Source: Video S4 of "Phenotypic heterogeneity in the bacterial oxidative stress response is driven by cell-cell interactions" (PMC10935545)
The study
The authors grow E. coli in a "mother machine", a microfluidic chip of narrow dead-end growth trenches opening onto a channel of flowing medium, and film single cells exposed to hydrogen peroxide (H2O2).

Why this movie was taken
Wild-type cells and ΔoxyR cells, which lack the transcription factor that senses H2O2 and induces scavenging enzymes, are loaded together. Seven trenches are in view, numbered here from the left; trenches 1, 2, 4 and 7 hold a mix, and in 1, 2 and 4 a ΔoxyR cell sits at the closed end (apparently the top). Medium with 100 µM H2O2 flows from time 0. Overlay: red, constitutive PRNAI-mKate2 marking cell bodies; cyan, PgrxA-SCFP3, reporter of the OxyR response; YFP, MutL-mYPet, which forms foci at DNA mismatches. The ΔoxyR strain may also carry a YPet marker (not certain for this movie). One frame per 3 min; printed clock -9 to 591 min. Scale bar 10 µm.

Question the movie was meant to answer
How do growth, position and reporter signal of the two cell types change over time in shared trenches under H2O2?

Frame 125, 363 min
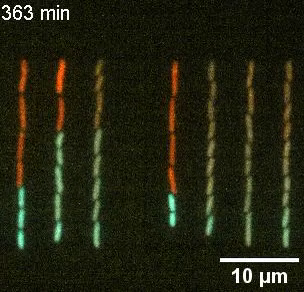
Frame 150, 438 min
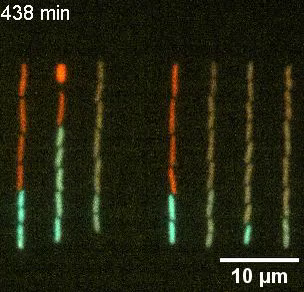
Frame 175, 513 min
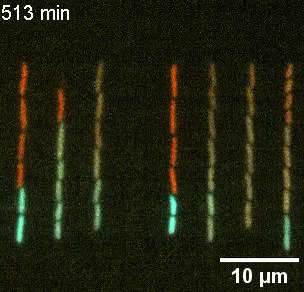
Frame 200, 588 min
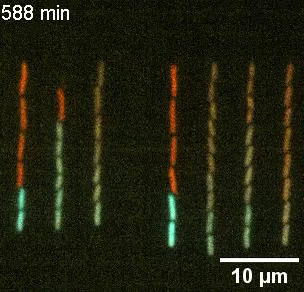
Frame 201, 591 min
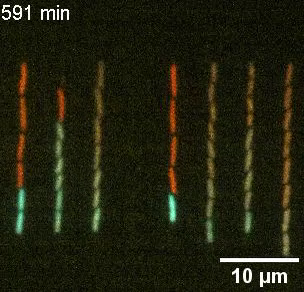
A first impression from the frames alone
A nearly PgrxA-negative lineage takes over trench 7 and stays dim even at the mouth. Seen: by about 500-513 min closed-end cells look close to untreated, and this state moves outward with growth until it fills most of the file by 573-591 min. Its mouth cells remain dim, while mouth cells in trenches 5 and 6 still show some PgrxA and trench 4 is very bright. Growth continues with doubling near 50 min. Other full wild-type files of similar length do not become this dim, so collective scavenging alone does not readily explain it. Inference: the closed-end founder may have entered a heritable low-OxyR state, gained higher scavenging, or lost reporter function by mutation; deep relaxation with reporter dilution remains possible. The PgrxA-dark phenotype resembles ΔoxyR, but the mKate2-to-YFP balance and continued growth argue against leftover mutants.

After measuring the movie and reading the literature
A dimmer, redder bacterial family fills one trench
Late in the film one family of bacteria spreads through one of four full trenches with about half its neighbours' induced peroxide-alarm signal and a brighter red marker, yet its alarm still rises toward the open end, so the alarm is reduced and not lost.

What cannot be settled comes first: cause. Rechallenge, sequencing, plasmid counts and a second OxyR reporter are needed, and none can be run on a movie. One test also went against my first reading: T7 is larger than the variation I could measure elsewhere.

In 1 of 4 full wild-type trenches, a closed-end cell at about 468-483 min begins a clade that is redder and less cyan than the cells ahead. Its boundary follows cell tracks, so it is a real lineage. Induced CFP above the pre-treatment level is 0.50, 0.43 and 0.55 of the other trenches' median at three depths. Closed-end red rises 30%, against 13-17% elsewhere, which explains part of the untreated-looking orange.

The cells are not PgrxA-negative. Clade CFP is 21-31, against 12.2 before treatment and 11.5-12.8 in arrested mutants, and along one path it falls to 22 and climbs to 45 outward. They double every 48 min, like the other trenches. The mouth claim is barely testable: the clade reaches it about the last frame, and the cells there mostly lie ahead of the reddest clade.

Is it unusual? Every full trench here fades over hours, and Video S5's one wild-type trench ends at the same level, gradually (display scaling may differ). That contradicts the claim that other full files do not become this dim. But in Video S1, 0 of 504 windows from 21 length-matched trenches are <=0.55 at all three positions and 4 are <=0.65, and S1's median does not fade. T7 is therefore an outlier among neighbours, though one event. In Video S3, 11 of 11 full trenches turn dim and red together, a field-wide change.

The paper describes slow mother-cell fluctuations (Fig 3C) and correlated relatives (Figs 6H, S6). Its mixed-trench figures (Fig 4, Fig S4) show early responses, snapshots and dOxyR growth, not this clade. I favour inherited non-genetic variation made visible by mother-cell geometry, at about 45%. Fewer copies of the pSC101 reporter plasmid (about 25%) fits the near-uniform deficit but not the red rise. Stronger scavenging (about 15%) should deepen inward and does not. Full loss of OxyR is very unlikely, since the cells grow and induce.

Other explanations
1. Fewer copies of the pSC101 reporter plasmid (about 25%); the Methods passages read name no kanamycin in the flow medium. For: nearly one factor at three depths and an outlier against S1. Against: needs a separate cause for the red rise; copy number not measurable here.
2. Higher scavenging or lower peroxide exposure in this file (about 15%). For: low CFP with normal growth. Against: a stronger collective sink should deepen inward, but the ratio is flat; file length is normal.
3. Heritable low-OxyR state or oxyR loss (about 5%). Against: 48 min doubling under 100 uM H2O2 and rising CFP; dOxyR cells here stop, with B 11.5-12.8. A partial low-OxyR state is not excluded.
4. Leftover dOxyR cells (below 2%). Against: pushed out by about frame 30; the clade arises in a CFP-positive file.
5. Display, exposure or focus artefact (about 5%). Against: the boundary moves with cells and T3/T5/T6 show no comparable red rise.

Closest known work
Nearest, opened: PMC10935545, same strains and chip; reports PgrxA correlation among relatives (Figs 6H, S6) and slow mother fluctuations (Fig 3C). Left as new: one late clade with about half the induced CFP, a 30% red rise and normal growth. PMC9827559 (passages opened): same reporter, steady state after induction, no induction in dOxyR; no dim lineage in the passages read. PMC4177670 (abstract opening only): non-genetic memory from inherited lac proteins. PMC5785507 (abstract only): pSC101 mutations raise copy number, the opposite direction. Six searches, titles and abstracts only, found no report of this case.

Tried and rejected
PgrxA-negative lineage: rejected (CFP above baseline and rising outward). Leftover dOxyR: rejected. Longer shielding file: rejected. Altered growth rate: rejected. Same cause as the S3 late change: not supported; there all full trenches change together, red more than doubles and kymograph tracks flatten. First S1 length-matched test failed (kept 3 trenches with bad edges); redone with 21 trenches in a check, and it came out against calling T7 ordinary in size. S1 and S4 differ in display scaling and in baseline handling, so the comparison is approximate.

